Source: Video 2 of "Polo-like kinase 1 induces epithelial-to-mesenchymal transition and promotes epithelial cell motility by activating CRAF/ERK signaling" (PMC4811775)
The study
The authors ask what the cell cycle kinase PLK1 (Polo-like kinase 1) does outside cell division, by raising or lowering its level in human prostate epithelial and prostate cancer cells and examining cell behaviour, including movement.

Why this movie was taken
It is one of a pair following the random movement of single, sparsely plated cells. This one shows RWPE-1 cells (immortalised normal human prostate epithelial cells) stably infected with lentivirus encoding Flag-tagged human PLK1, so that they overexpress it; the companion Video 1 shows control RWPE-1 cells. Cells are on a collagen-coated dish at 37°C. The picture is a single grey panel that looks like transmitted light; no fluorescent marker is described for it. The methods give one image every 3 min for 9 h; the clock printed in yellow (apparently hours:minutes:seconds) runs from 0 to 08:36:00 over 173 frames, which fits 3 min per frame. No scale bar is visible in the frames seen and no pixel size is given.

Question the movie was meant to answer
How do individual PLK1-overexpressing cells move over several hours, in distance and speed, for comparison with control cells?

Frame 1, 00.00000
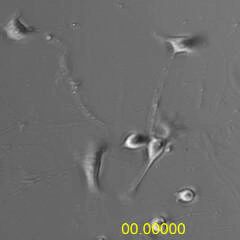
These are single RWPE-1 prostate epithelial cells on collagen, carrying extra Flag-tagged PLK1 and plated so sparsely that most lack the neighbours that would hold them in a sheet. A crawling cell typically pushes out a thin lamellipodium by actin polymerisation, grips collagen through integrin adhesions, and uses actomyosin to pull its body forward and release its rear. PLK1 is best known for driving mitosis. The experiment asks whether raising it changes how far and how fast cells travel, which needs the control movie for comparison.

At the start the cells are in varied states of adhesion and polarity. One cell near the centre has drawn out a long, thin process ending in a faint, flattened foot, and it touches at least two neighbours, so this small group is not truly isolated. The broad, curved cell beside them is well spread and may already have a front and rear. Thin, beaded strands run from near the two upper cells toward the middle; they are probably stretched tails or membrane left on the collagen by earlier migration, though a still frame cannot prove direction. The small, rounded cell below the group is weakly spread, and could be newly attached, preparing to divide or unhealthy.

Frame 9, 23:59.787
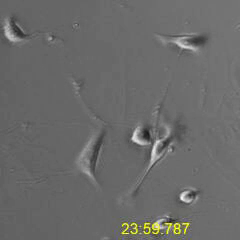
The sparse cells are remodelling their adhesions and polarity over these 24 minutes more than they are travelling. The upper cell nearest the group keeps its strand at first; the stretch next to the cell thins from about 15 minutes and is gone by 24, leaving a short spike, and the cell draws in its three-cornered shape to become a spindle. This supports the tail reading: actomyosin tension probably overcame adhesion, leaving membrane on the collagen near the group. The upper cell at the field's edge also loses part of its strand within minutes and edges away from it, still trailing a thin tether.

The broad, curved cell is repolarising: it bulges on its outer side, narrows its lower end into a tail and extends its opposite end, presumably through new actin-driven protrusion, until by 21–24 minutes the tip meets the loose end of the edge cell's strand. The compact cell in the group rounds up slightly and shifts, while its long-process neighbour stays anchored as its foot spreads a little. The small rounded cell stays rounded, showing no sign of spreading or division.

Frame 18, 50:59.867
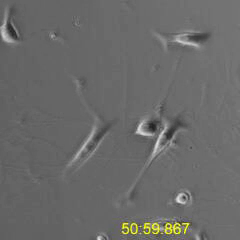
The cells are pulling on their anchored ends and rebuilding protrusions, with little net travel. The broad, curved cell repolarises fastest: it loses its lower tail within about six minutes, then extends that end in a new direction. By 51 minutes it is a long spindle with a forked upper end, so the earlier tail did not commit it to a direction. One prong of the fork lies along the loose end of the edge cell's strand, which may offer a ready foothold. Adhesion turnover and actomyosin contraction probably allow the switch.

The long-process cell keeps its foot fixed while its body lengthens and its opposite end fans out, as if two adhesive ends were pulling against each other. Its compact neighbour moves slightly along with it. The cell at the field's edge drops its tether at roughly 36–42 minutes, leaving a bead and the beaded strand behind, then draws itself into a more compact shape at the edge. The other upper cell gains a forked, flattened end.

The group's strand again reaches nearly to that upper cell, so my abandoned-tail reading is less secure; it may be a living process. The small rounded cell shows no lasting spread.

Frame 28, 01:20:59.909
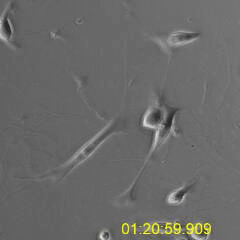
The small rounded cell has begun to polarise: it stays round until about 66 minutes, then loses its round outline and by 81 is a teardrop with a pointed process. It is therefore viable and probably gaining adhesion, making my dividing and unhealthy readings unlikely.

The spindle cell resolves its fork by giving up the prong on the edge cell's old strand. That prong thins from about 60 minutes, and by 75 a gap separates the body from the strand, which stays in place with its beads as it has from the start; the other prong widens into a fan. The spindle's opposite end sends out a long, branched process, so it stretches both ways with little net travel; competing protrusions probably share actin and adhesion.

The compact cell moves up against its long-process neighbour, partly overlapping it, and extends a flattened tip along the strand toward the upper cell. The neighbour's foot stays anchored. The upper cell shortens at its pointed end and broadens its forked end, perhaps establishing a front there, with a branch reaching toward the strand. The edge cell extends a process from about 60 minutes and becomes a two-ended spindle.

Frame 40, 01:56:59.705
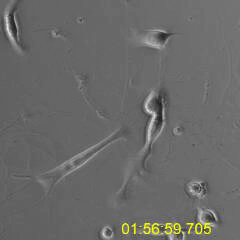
Several cells now commit to a direction and move their bodies. The upper cell advances nearly half a body length behind its forked end, which becomes a broad front as its opposite end thins to a trailing spike, confirming the front I proposed. The strand swings with it, so it is probably a living, attached tether, not an abandoned tail.

The spindle cell's nucleus shifts toward its branched end, which widens while the long process is cut down to a remnant. Its other end stays anchored and narrows, so that end now looks like the rear.

The compact cell and its neighbour align lengthwise. The tip toward the upper cell extends until about 105 minutes, then withdraws. A flattened sheet spreads along the neighbour's long process, and a side spur leaves a rounded fragment.

The small cell becomes a spindle while a second small cell spreads into view beneath it. The first then recoils toward its pointed end and rounds up within six minutes, its surface granular. Lost adhesion, mitotic entry or blebbing death are possible, reopening readings I dismissed too soon.

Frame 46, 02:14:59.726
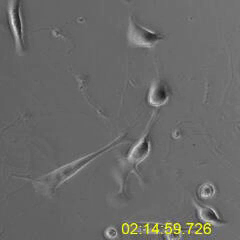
The paired cells pull apart as the long-process cell finally turns its anchored foot into a front. Its body is pressed against the compact cell at first, slides toward the flattened sheet, and by about 129 minutes a gap has opened, bridged by thin strands that lengthen to 135. The sheet probably provides traction while actomyosin draws the body forward; the strands suggest that membrane contacts or retraction fibres resist separation. The compact cell rounds up and shifts the opposite way, toward the upper cell. Contact-triggered repulsion could explain this, but so could simple loss of grip.

The upper cell keeps its direction, shortening its rear spike as its front spreads into a wide fan. The spindle cell broadens its leading end and thins its rear, with little body displacement.

The small cell loses its granular surface by about 123 minutes, extends a short point, then withdraws it and is round again by 135. This reversible behaviour weakens the blebbing-death reading and favours unstable adhesion; mitosis remains unproven.

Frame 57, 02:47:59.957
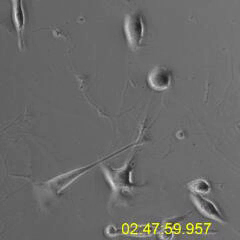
The separation becomes complete: the long-process cell hauls its body onto its old foot while the compact cell rounds fully and shifts the other way. By about 150 minutes the bridge no longer clearly reaches the compact cell; only faint fibres remain. The long-process cell's body slides into the sheet until about 156 minutes, then spreads into several corners with inward-curving edges, as expected when contractile cortex pulls between adhesions. It still trails a thin, branched tail. The compact cell's smooth, round form could mean mitotic entry or weak adhesion; chromosomes or a division would decide.

The spindle cell lengthens its narrow end across that tail while its opposite end keeps a broad fan. That weakens my simple rear label.

The upper cell loses its tether to the compact cell by about 141 minutes, then its fan and rear spike, and becomes a smooth oval turned roughly at right angles to its earlier path, so its direction did not persist.

The small cell turns granular again at 141 minutes, smooths, then holds a pointed shape from about 156 minutes, further evidence against blebbing death.

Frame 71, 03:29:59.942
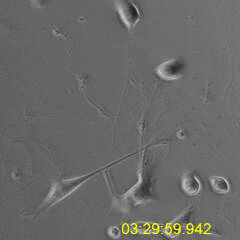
The cells are resetting their fronts again, and the compact cell recovers from rounding without dividing, which weakens my mitosis reading. It stays round until about 174 minutes, then becomes a teardrop, its broad end facing away from the group and its point toward the remaining fibres. Renewed adhesion and actin protrusion probably let it leave.

The long-process cell repolarises in place. From about 183 minutes a fan grows on the side away from its old sheet, while the tail lengthens and stays pinned along with a side arm; traction is probably divided among several anchors.

The spindle cell's broad fan collapses to a point as its opposite process grows, so it stretches with little travel.

The upper cell tapers behind, advances and shortens its rear along the new axis it took as an oval, roughly at right angles to its first path. It has therefore truly repolarised. The edge cell leaves the field by about 195 minutes.

The small cell, touching its neighbour, turns round and granular at 183–192 minutes. The neighbour, a spindle until about 171, also rounds by 198. By 204 the two are separate, and by 210 the first is smooth and pointed, suggesting contact-triggered or spontaneous loss of grip.

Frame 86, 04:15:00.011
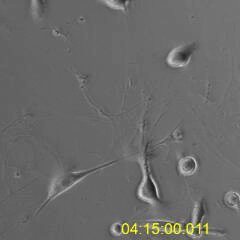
The cells combine real travel with fronts that fail. The long-process cell steadily withdraws its side arm, then between about 246 and 255 minutes loses its fan and becomes a narrow, bulbous body on its pinned tail. Contraction probably outpaced its adhesion, so the fan I described was not a lasting front.

The compact cell keeps leaving the group, now with a narrow point ahead and its round end behind. The fibre toward it shortens as probable residual tension is released, and my broad-end-as-front reading no longer holds. The upper cell also persists on its new heading, carrying its body largely out of view, while a process from a cell out of view grows in near where the edge cell left.

The spindle cell's process reaches a rounded fragment, then thins near the crossing by 255 minutes, apparently leaving its far end behind, while its body spreads a thin sheet.

The first small cell turns granular and shifts away within nine minutes. Its neighbour advances toward the fragment with a brief point, then rounds, trailing a fine fibre. Their separation now looks like real movement by both cells, with weak grip.

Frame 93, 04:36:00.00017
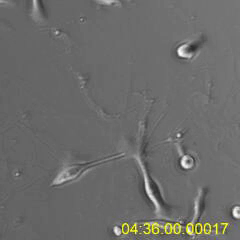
The spindle cell finally lets go of its rear. Its trailing spike shortens from about 258 minutes and is gone by 264, leaving a blunt end that later narrows to a point. Such fast recoil suggests that adhesions failed under actomyosin tension. The body advances only modestly, while its opposite process still reaches the crossing and a faint sheet surrounds the contact, so my view that it had left its far end there was probably wrong.

The long-process cell recovers from its bulbous phase: its body slims and stretches away from the still-pinned tail behind a small, spreading tip, probably a renewed front. The compact cell keeps moving slowly away, pointed end leading.

The nearer small cell grows a short, broad process that reaches the rounded fragment by about 270 minutes, showing that a rounded cell can still protrude. The other becomes oval, then round again. Their sudden brightness at 273 minutes accompanies a focus shift and is not evidence of mitosis or death.

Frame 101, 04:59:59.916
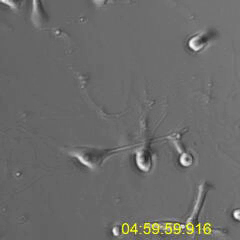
The long-process cell loses its tug-of-war. Its leading tip narrows to a point by about 291 minutes, and within six more minutes the cell recoils onto its pinned tail as a compact oval. That speed suggests stored tension pulled it back once the tip's adhesions failed, faster than crawling would. The small spreading tip I called a renewed front therefore did not hold, and the old rear proved the stronger anchor.

The spindle cell does the opposite. Its process crosses the tail at about 285–288 minutes and by 297 lines up with the fibre to the rounded fragment, perhaps using that fibre as a track. Its blunt rear pulls in and becomes ragged, and its body shifts toward the crossing, so the process is probably now giving real traction.

The compact cell keeps creeping away from the group. The nearer small cell stays round but keeps its short process at the fragment, its steadiest attachment so far.

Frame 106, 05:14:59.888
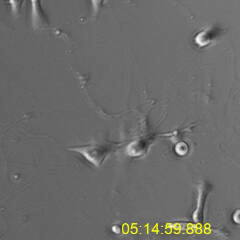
The long-process cell finishes recoiling and then turns its axis to match its neighbour's process. Within about six minutes it rounds up against the crossing. From about 309 minutes it lengthens along the spindle cell's process, and by 315 it has a tapered edge on the fragment side and a blunt end nearer the spindle cell. Its old tail is now a faint, grainy strip at right angles to the body, so the pinned tail I called the stronger anchor no longer sets its axis. Cell–cell adhesion or contact guidance along the process could explain the turn, though the frames cannot show which.

The spindle cell shifts slightly toward the crossing. Beyond the fragment, a forked tip lengthens steadily, probably its own leading end, though overlap leaves the owner uncertain.

The nearer small cell stays round while its process shortens and its body is drawn toward the fragment, so that attachment bears load and probably transmits contraction. The compact cell keeps creeping away. The sliver of the upper cell still in view narrows to a process that lengthens back into the field, so that cell is probably reversing.

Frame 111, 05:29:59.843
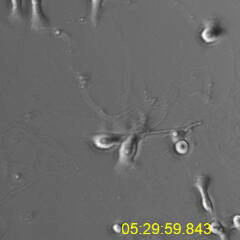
The spindle cell frees its rear, while the long-process cell builds a new front beside it. The spindle cell keeps its rear spike and corner until about 324 minutes, then loses both and is a smooth oval by 330, its body drawn toward the crossing. Actomyosin tension probably outlasted the rear adhesions, with the long process anchoring the other end. That process now runs almost continuously from the cell past the fragment to a slightly longer tip, strengthening the case that the tip is its own.

The long-process cell spreads a thin sheet from its blunt end from about 318 minutes, then lengthens behind it, so its alignment with the neighbour's process was brief. It now lies across that process, roughly in line with its old tail. The sheet is probably an actin-driven lamellipodium; contact may bias it outward, but chance repolarisation is equally possible.

The compact cell creeps farther away and becomes rounder. The small cell remains round at the fragment.

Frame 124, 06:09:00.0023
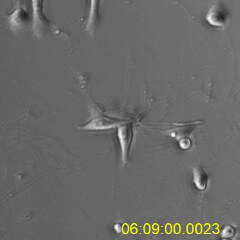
The spindle cell reverses. Its freed rear becomes a new front: by about 336 minutes it spreads a corner away from the crossing, and by 342 it is a broad triangle, then adds a long point. Another corner grows onto the edge cell's old beaded strand by about 345 minutes and broadens along it. The strand may act as a track: isolated epithelial cells on patterned lines favour ground that cells have already covered (PMC8257581). Rear release probably freed actin and adhesion components for new protrusion, so my expectation that its process would pull it toward the fragment was wrong. That process thins from about 357 minutes, and by 369 only fine fibres join the crossing to a thicker far segment; the tip is probably being stranded as a retraction fibre, though it may still be tethered.

The long-process cell's sheet forks, then collapses to a point by 363–369, another front that fails while its other end stays held at the crossing.

Below the small round cell, a spindle-shaped cell recoils its rear within six minutes, then advances slowly, trailing a fibre. The small cell stays round, although the flattened membrane beside the fragment broadens. The compact cell keeps moving away.

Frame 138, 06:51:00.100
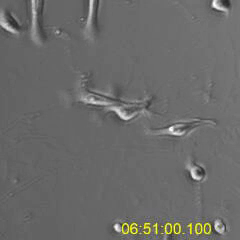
The small round cell finally spreads, regaining the grip it lost when it rounded up from a spindle about three hours earlier. It stays round until about 384 minutes, elongates by 390, and is drawn into the flattened membrane at the fragment. By 411 it is a spindle with a process at each end, one continuous with the thick far segment. Its short attachment probably strengthened until integrin adhesion and contractile pull could flatten the body. That segment outlasts the fine fibres to the crossing, which fade by about 390, so my assigning the tip to the spindle cell now looks doubtful; it may have been the small cell's all along.

The long-process cell's collapsed front becomes its rear: its body moves toward the crossing, the point stretches into a thin tail, and this retracts between about 384 and 405 minutes. The cell ends up lying along the spindle cell, suggesting adhesion or contact guidance.

The spindle cell loses its long point, then spreads a thin fan along the old strand as far as its bead cluster and narrows behind it, which supports the track reading. The lower cell rounds, then grows a short protrusion opposite its trailing fibre. The compact cell is leaving the field.

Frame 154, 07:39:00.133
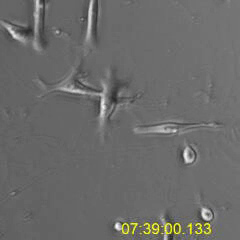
The paired cells now head different ways, each by building a new front. The long-process cell keeps its curved shape until about 426 minutes, then protrudes sideways on both flanks. By 444 it is triangular, and by 459 its body is a spindle at right angles to the spindle cell's rear, while its old arm has dwindled to thin, branched strands. The new ends probably outcompeted that arm for actin and adhesion, so the side-by-side alignment I noted was temporary. The spindle cell pulls away behind a widely forked front, with a third process, but its narrow rear still touches its partner. That contact may bias protrusion outward.

The small cell consolidates its spread, flattening into a longer spindle with a broad, blunt end, which supports firmer adhesion. The lower cell advances steadily behind its point, and its trailing fibre fades. From about 435 minutes another round cell points along that fibre and shifts the same way, perhaps guided by membrane or matrix left behind. The compact cell has left the field.

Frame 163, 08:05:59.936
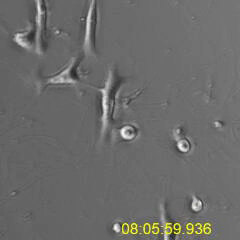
The small cell loses its spread shape abruptly, so the firmer adhesion I inferred did not last. By 462 minutes its process has shortened, leaving a bead at the old tip. By 468 the body has recoiled toward its broad end and is nearly round, suggesting stored actomyosin tension released by adhesion failure. A faint sheet beside it from about 471 suggests it still grips there; mitotic rounding remains possible, but no division is visible.

The spindle cell pulls free more slowly. Its body advances while its rear thins to a thread by 474 that still reaches its partner at 486, as expected of a persistent adhesion under load. Its side arm lengthens and by about 483–486 comes up against the spread foot of the process sent back by the upper cell. The long-process cell's old side strands lose their clear link to its flank, and the cell lengthens along its new axis.

The lower cell stretches a process to the fragment exposed by the recoil, then shortens it as its body follows, consistent with traction through that contact. The round cell behind keeps moving the same way.

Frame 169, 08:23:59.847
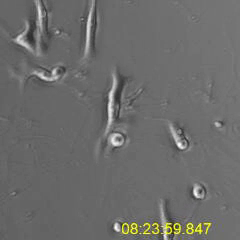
The spindle cell finally breaks its link to its partner, then folds in its remaining rear arm. The thread still spans the gap at 492 minutes and is not clearly visible by 495. The partner's drawn-out corner then flattens, so the thread was probably pulling on both cells. The freed body shifts toward its front, and its side arm holds until about 498 minutes, then curls into a rounded bulb by 504. Contraction probably outlasted that arm's adhesion, making the third process I noted another rear anchor. The arm's tip had lain close against the upper cell's process, whose foot also narrows to a point by about 495–501, so contact-triggered retraction of both is another possibility.

The small cell stays round yet moves toward its faint sheet and up against the partner's lower end, supporting residual grip.

The lower cell, round until about 495 minutes, extends a stout process past the fragment with little body movement; a fine fibre at its tip may be a guide or tether. The round cell behind turns granular at 489–492 minutes, elongates, then rounds again farther along, so transient blebbing can accompany movement here rather than death.

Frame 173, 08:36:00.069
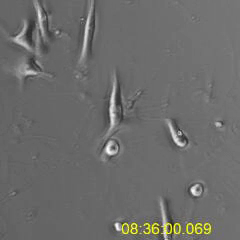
The spindle cell completes its rear release and carries its body forward. The rear bulb merges smoothly into the body by about 510 minutes. The cell flattens into a wedge at 513 and a broad triangle by 516, trailing only a thin tail. Contraction probably returns the bulb's membrane and cytoplasm to the body while the front's adhesions hold, which supports my rear-anchor reading of that arm.

Its former partner narrows to a point at its upper end, beyond the flank the thread once pulled, and its bulk shifts toward the opposite end. That end lies against the small cell, which stays round but slides along the partner's process. The small cell may be using it as a guide or be pulled through contact; overlap hides which.

The lower cell keeps its process and smooths its rounded rear with little travel, while the round cell behind creeps onward, trailing a fibre. Across this recording, advance comes in bursts limited by anchorage. Control cells in the companion movie scarcely leave their places, so the mobility differs with PLK1, though one field of each cannot prove the cause.

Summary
These RWPE-1 cells migrate mainly as individuals, many drawn out into spindles: they push out protrusions, grip collagen and contract against their anchors, probably through actin, integrins and actomyosin. Their advance depends on which end holds. During the first 80 minutes they mostly reshape. By 01:57 the upper cell advances behind a broad front; it then turns, leaves view and, from about 05:00, apparently sends a process back. From about 02:09 the compact and long-process cells separate. The compact cell rounds, repolarises by 03:30 and keeps travelling until it leaves the field after 06:51.

The long-process cell repeatedly loses its front. Its tip detaches near 04:57 and the body recoils onto its rear anchor, so much of its movement yields little net travel. The spindle cell frees its rear by 05:30, protrudes from that end by 05:42 and reverses along an old strand. Its last link to its partner disappears by about 08:15, and its body then advances. A second small cell, a spindle at 02:48, rounds by 03:18, spreads again by 06:51 and recoils by 07:48. Adhesion therefore seems both to power movement and to restrain it.

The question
The movie answers this well beside its control. The cells move in bursts: pauses and shape changes alternate with body shifts and recoils lasting minutes. With positions read about hourly, seven of these cells cover roughly ten times more path per hour than twelve control cells (medians about 21 and 2 picture units per hour; the control value is close to reading error). The compact cell is among the most persistent, the spindle cell ends roughly two body lengths from its start and the long-process cell about one, whereas control cells stay rounded or broadly spread and end within about half a cell width of where they began, apart from shifts at division. With no scale, I cannot give micrometres, and I assume equal magnification. Cells leaving the field also limit tracking. One field of each shows a clear difference but not its cause. Other reports by the same group describe PLK1 raising prostate epithelial motility through CRAF–ERK signalling and a spindle-shaped, mesenchymal change (PMC5664070); no signalling is visible here.

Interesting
1. Contacts do not mature into a stable island. The compact and long-process cells part near 02:15 and do not meet again; the long-process and spindle cells lie together by 06:51 and lose their last link near 08:15. Control neighbours mostly stay side by side. PLK1 overexpression is reported to lower E-cadherin and disrupt junctions (PMC5664070), but weak junctions or contact repulsion remain guesses here. Imaging E-cadherin in both lines, with junction-blocking antibodies on controls, would test this.

2. Cells round up, sometimes turn granular, then spread or move again, with no division that I could identify (compact cell, 02:48–03:30; round cell behind the lower cell, 08:09–08:24). In the control movie at least six cells round into smooth bright spheres and divide, one about 40 minutes after rounding, although another stays round throughout. The contrast favours unstable adhesion or high cortical contractility over mitosis, though an interrupted attempt at mitosis is possible. Chromatin and cell-cycle reporters, adhesion imaging and PLK1 or ROCK inhibition could separate these.

3. Rear release may trigger a new front, and old trails may steer it. The spindle cell loses its rear by 05:30, protrudes there by 05:42, then spreads along a strand left by another cell. The order is clear, but causation is uncertain from one cell. Cutting tails by laser while imaging actin and Rac activity, on fresh and previously crossed collagen, would test it, with cuts in control cells showing whether PLK1 matters.

